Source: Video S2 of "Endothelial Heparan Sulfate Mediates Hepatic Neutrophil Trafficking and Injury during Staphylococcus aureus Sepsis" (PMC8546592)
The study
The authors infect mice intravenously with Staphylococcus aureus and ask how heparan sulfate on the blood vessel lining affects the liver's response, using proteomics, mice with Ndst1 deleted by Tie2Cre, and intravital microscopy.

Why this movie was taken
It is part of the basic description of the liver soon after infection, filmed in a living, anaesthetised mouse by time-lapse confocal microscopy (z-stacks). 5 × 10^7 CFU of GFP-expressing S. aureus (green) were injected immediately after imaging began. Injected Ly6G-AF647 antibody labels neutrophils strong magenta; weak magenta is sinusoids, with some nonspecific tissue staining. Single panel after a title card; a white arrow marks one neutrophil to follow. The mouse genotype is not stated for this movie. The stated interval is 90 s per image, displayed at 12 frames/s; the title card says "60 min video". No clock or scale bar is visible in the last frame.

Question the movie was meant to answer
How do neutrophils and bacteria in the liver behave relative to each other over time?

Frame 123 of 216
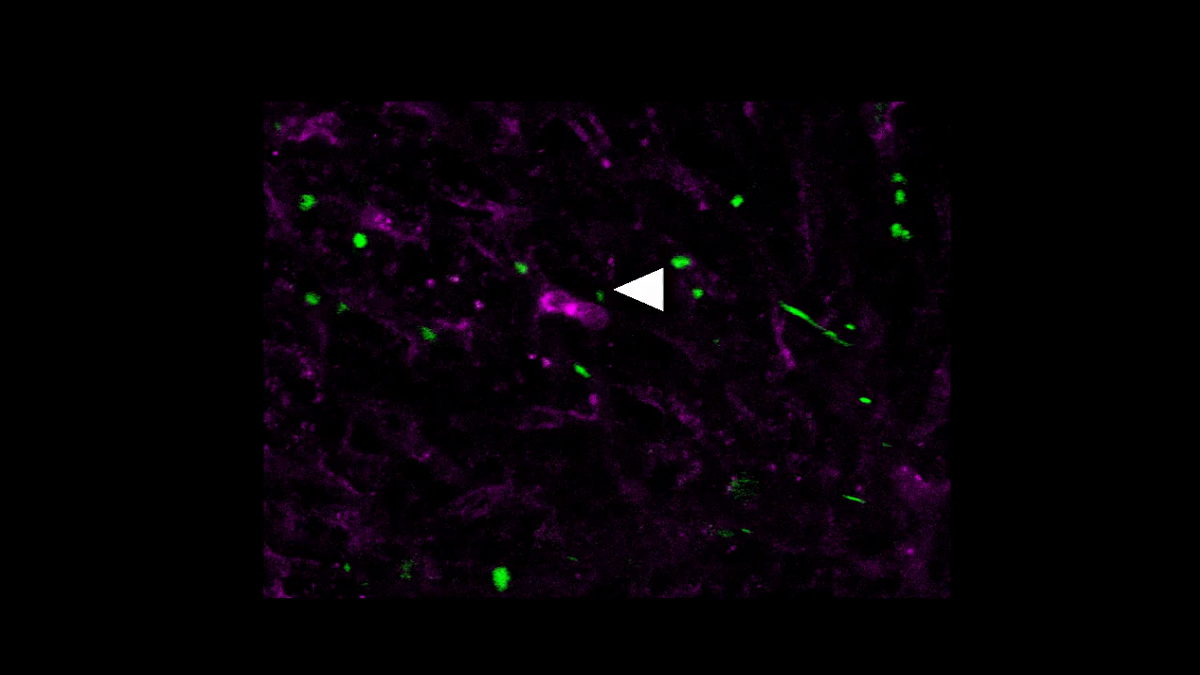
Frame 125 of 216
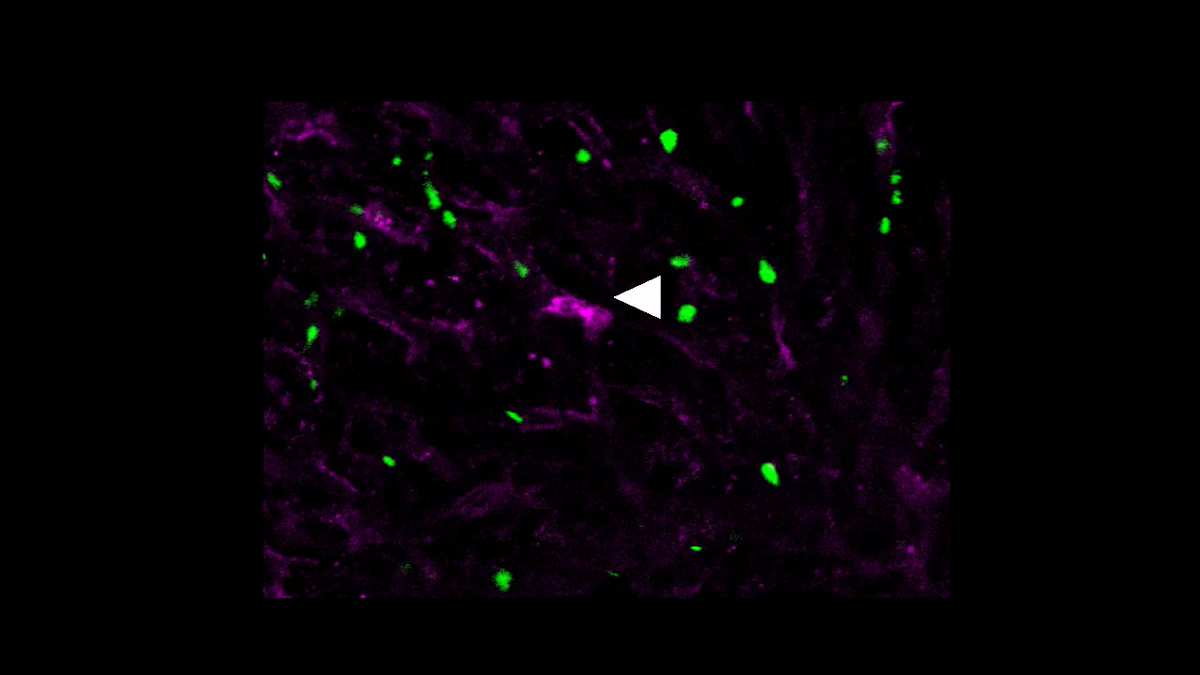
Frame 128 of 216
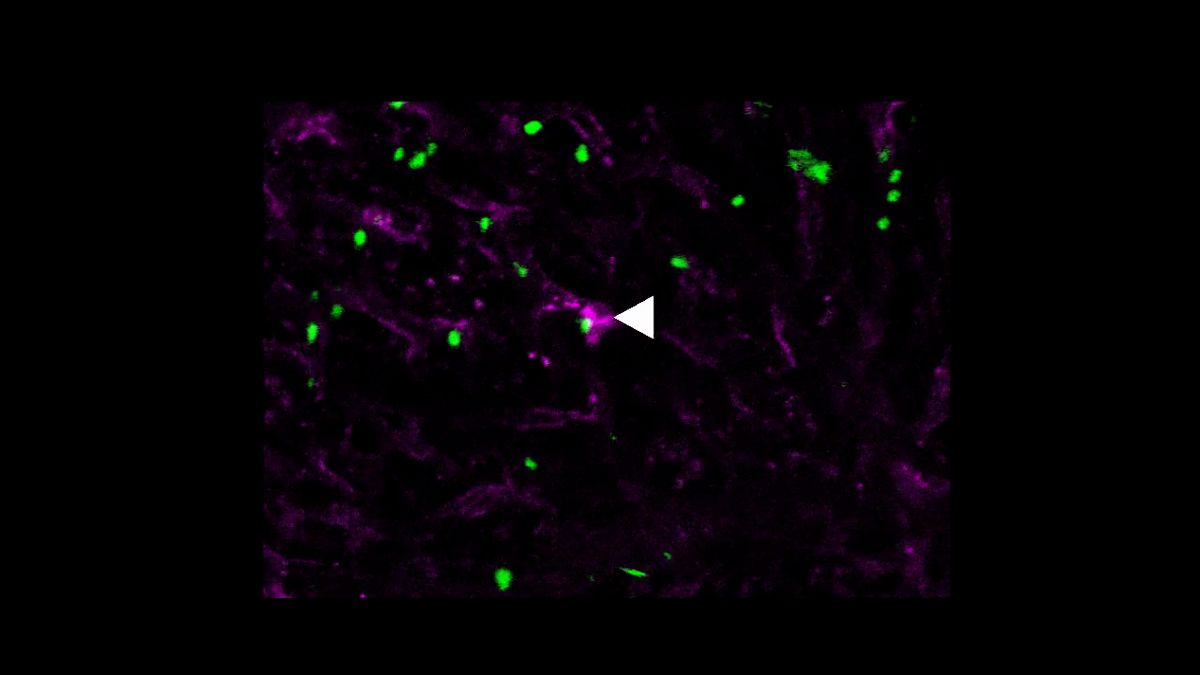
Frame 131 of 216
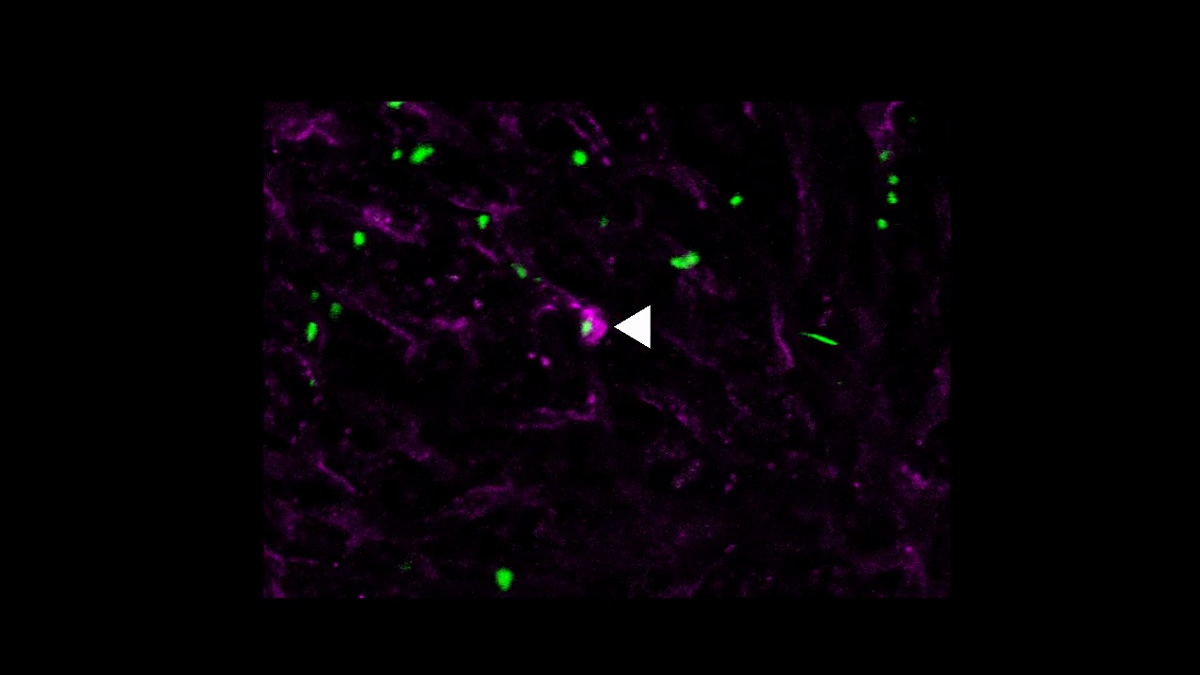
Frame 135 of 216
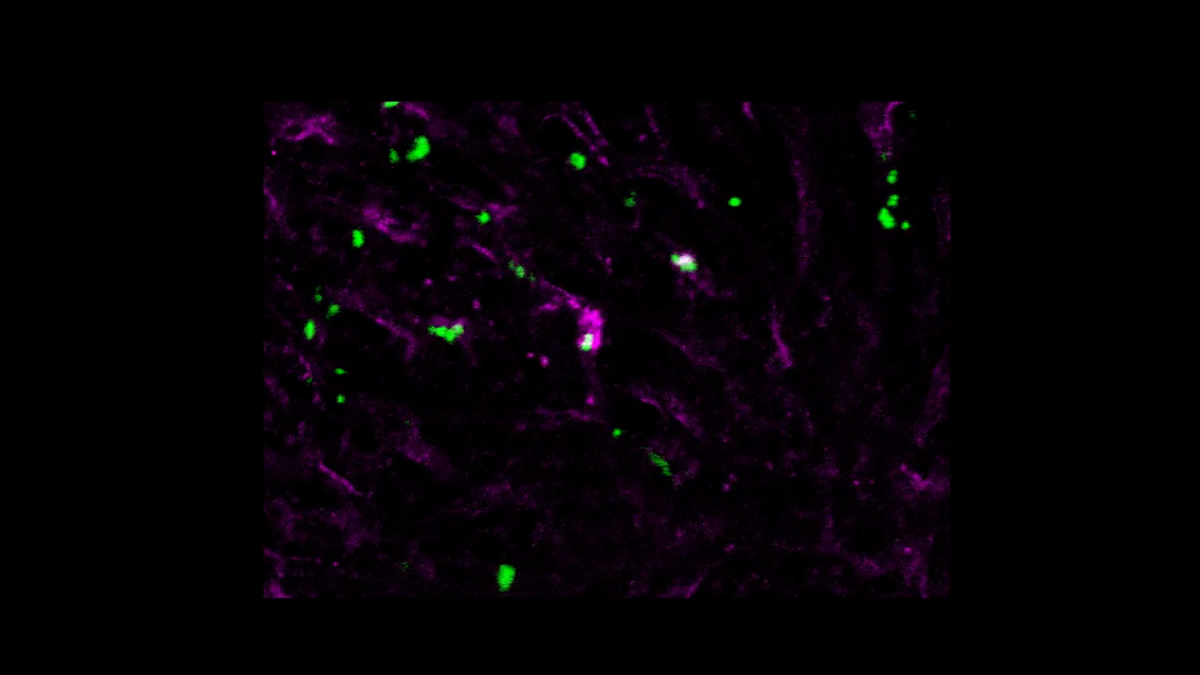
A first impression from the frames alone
Neutrophil appears to pick up bacteria that had been held in the vessel for most of the movie and removes them. The focus holds its place from the first image while other neutrophils pass. A Ly6G profile lies beside it from about 191, surrounds it by 201-204, and cell and focus then move together before both are gone by 210. This is retrieval of arrested bacteria rather than capture from flow, which the title card claims. It raises the possibility that bacteria first held by a Kupffer cell or endothelium are handed to a neutrophil and spread. The holder is not labelled, so handover is a guess.

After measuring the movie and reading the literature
Neutrophil carries off bacteria long stuck in liver
In one filmed event in a living mouse liver, a clump of Staphylococcus that had stayed in place for about 40 minutes was reached by a crawling neutrophil and moved away with it; most other neutrophils that touched a held clump left it behind.

Two tests that matter most cannot be run here: nothing labels Kupffer cells or endothelium, and no raw depth stacks are available. So who held the bacteria, and whether they were swallowed, stays open. The removal itself was seen cleanly once.

The liver traps most blood-borne Staphylococcus aureus within minutes. The caption presents this movie as neutrophils catching bacteria from the circulation. One focus at the upper left does something else. It keeps its place for 28 images, about 40 minutes, moving only with the tissue, and Ly6G around it stays at background. At frame 191 a Ly6G-bright body without GFP comes in from the upper left, touches it, overlaps it by 198, and stays about six to eight minutes. Bacteria and cell then shift right together in growing steps. No GFP is left at the origin, and both are gone at 210. The image dims and is reset at 195/196, but contact is seen on both sides. Part of the reported 'star' is fixed tissue label present throughout.

How general is it? Among stationary foci in S2, S1 and both parts of S3, 30 gained Ly6G. I inspected all: one was carried away, and one more, in S1, was moved about 11 um with a Ly6G cell but fragmented at the field edge. About seven were contacted by mobile neutrophils that left without them; in one Cre+ case the cell overlapped the bacteria for several images and then withdrew, leaving them. Contact is therefore usually not removal. About five bright foci across S2 and S3 also disappeared with no neutrophil nearby, so disappearance alone proves nothing; the case here rests on shared movement in two to three images. A clump pushed loose rather than engulfed remains the main rival.

Handover from a Kupffer cell is a guess. Kupffer cells are the likely holders on published grounds, yet bacteria inside them are described as shielded from neutrophils. Nothing here tests survival or spread.

The paper reports that some neutrophils appear to phagocytose S. aureus and keep trafficking, framed as sequestering circulating bacteria. It does not describe collection of stationary ones, and Fig 4 does not plot it. The act is known elsewhere: neutrophils crawl to E. coli held by lung endothelium and pluck pneumococci from splenic macrophages.

Verdict: a real event, seen cleanly once, and a liver example of known behaviour. It shows that the caption's capture from flow does not cover every neutrophil cargo in this movie.

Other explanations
(1) A loosened bacterial or platelet clump pushed or swept along by the squeezing neutrophil, without uptake: about 13%. For: green lies at the cell edge at first, the last jump is about 50 px in 90 s, and full overlap elsewhere ended with the bacteria left behind (strip 30). Against: green and Ly6G stay together in every displaced image.
(2) The focus left on its own and a different bacteria-bearing cell passed: about 5%. For: held bright foci do vanish without Ly6G. Of 14 bright tracks that ended early at low Ly6G (S2 7, S1 2, S3 Cre+ 5), about 5 had no green within 30 px in the next image, so were true losses or fading; the others are probably tracker breaks. Against: one main green object in every image, gradual steps, and the arriving cell carries no GFP at frame 191.
(3) Bacteria were already inside an unlabelled mobile leukocyte that moved off with the neutrophil: about 5%. Against: about 40 min without moving; a Ly6G body is seen approaching from (349,216).
(4) Projection or refocus artefact: about 2%. Against: contact before and after the frame 195/196 reset, and shared motion.
(5) Capture from flow, as the title card says: excluded for this focus only; it was not tested for the arrowed cell.

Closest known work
NEAREST, primary: PMC8089477 (opened), lung and spleen intravital imaging with heat-inactivated E. coli: a neutrophil migrates to bacteria held by endothelium, others capture from flow, circulating neutrophils carry E. coli. Same kind of sequence; different organ, dead bacteria.
NEAREST, review: PMC7683517 (opened), citing Deniset 2017 for splenic neutrophils 'plucking S. pneumoniae from the surface of red pulp macrophages' and Yipp 2017 for lung; those originals were not opened.
PMC13722319 (opened): neutrophils gather round infected Kupffer cells and add killing; no carriage in the passages read.
PMC4389265 (opened): MRSA caught in liver by Kupffer cells, neutrophils follow; no retrieval in the passages read.
PMC6019756 (opened): proposes neutrophil transfer of S. aureus from liver to kidney, from population genetics and neutropenia.
PMC7527534 and PMC7905207 (opened): intracellular S. aureus in Kupffer cells is shielded from neutrophils; sinusoidal endothelium is said not to capture staphylococci.
PMC6746390 (abstract only): fungal spores passed neutrophil to macrophage, the reverse.
LEFT AS NEW: one filmed instance in liver with live S. aureus after about 40 min of arrest.

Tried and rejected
First tracking seeded a faint neighbour and was discarded; its drift estimate was kept. The earlier draft inspected only some candidates and said S3 had no clear case; a check reviewed all 30 and that stands, with counter-examples added. The Ly6G-ratio search over-calls because weak sinusoid label and fading inflate it (many strips show small fixed magenta spots next to the focus). S2 (684,265) gained Ly6G at image 4-5, shifted about 30 px with it and then stayed; foci merged there, so it is not counted. S3 Cre+ (854,654) was already drifting and vanished beside a neutrophil that gained no GFP, so it is not counted. Tracks also end early for technical reasons: 17 of 28 in S2, 29 of 89 in S1, 11 of 43 and 31 of 67 in S3; these are mostly faint or small foci and are not a detachment rate.

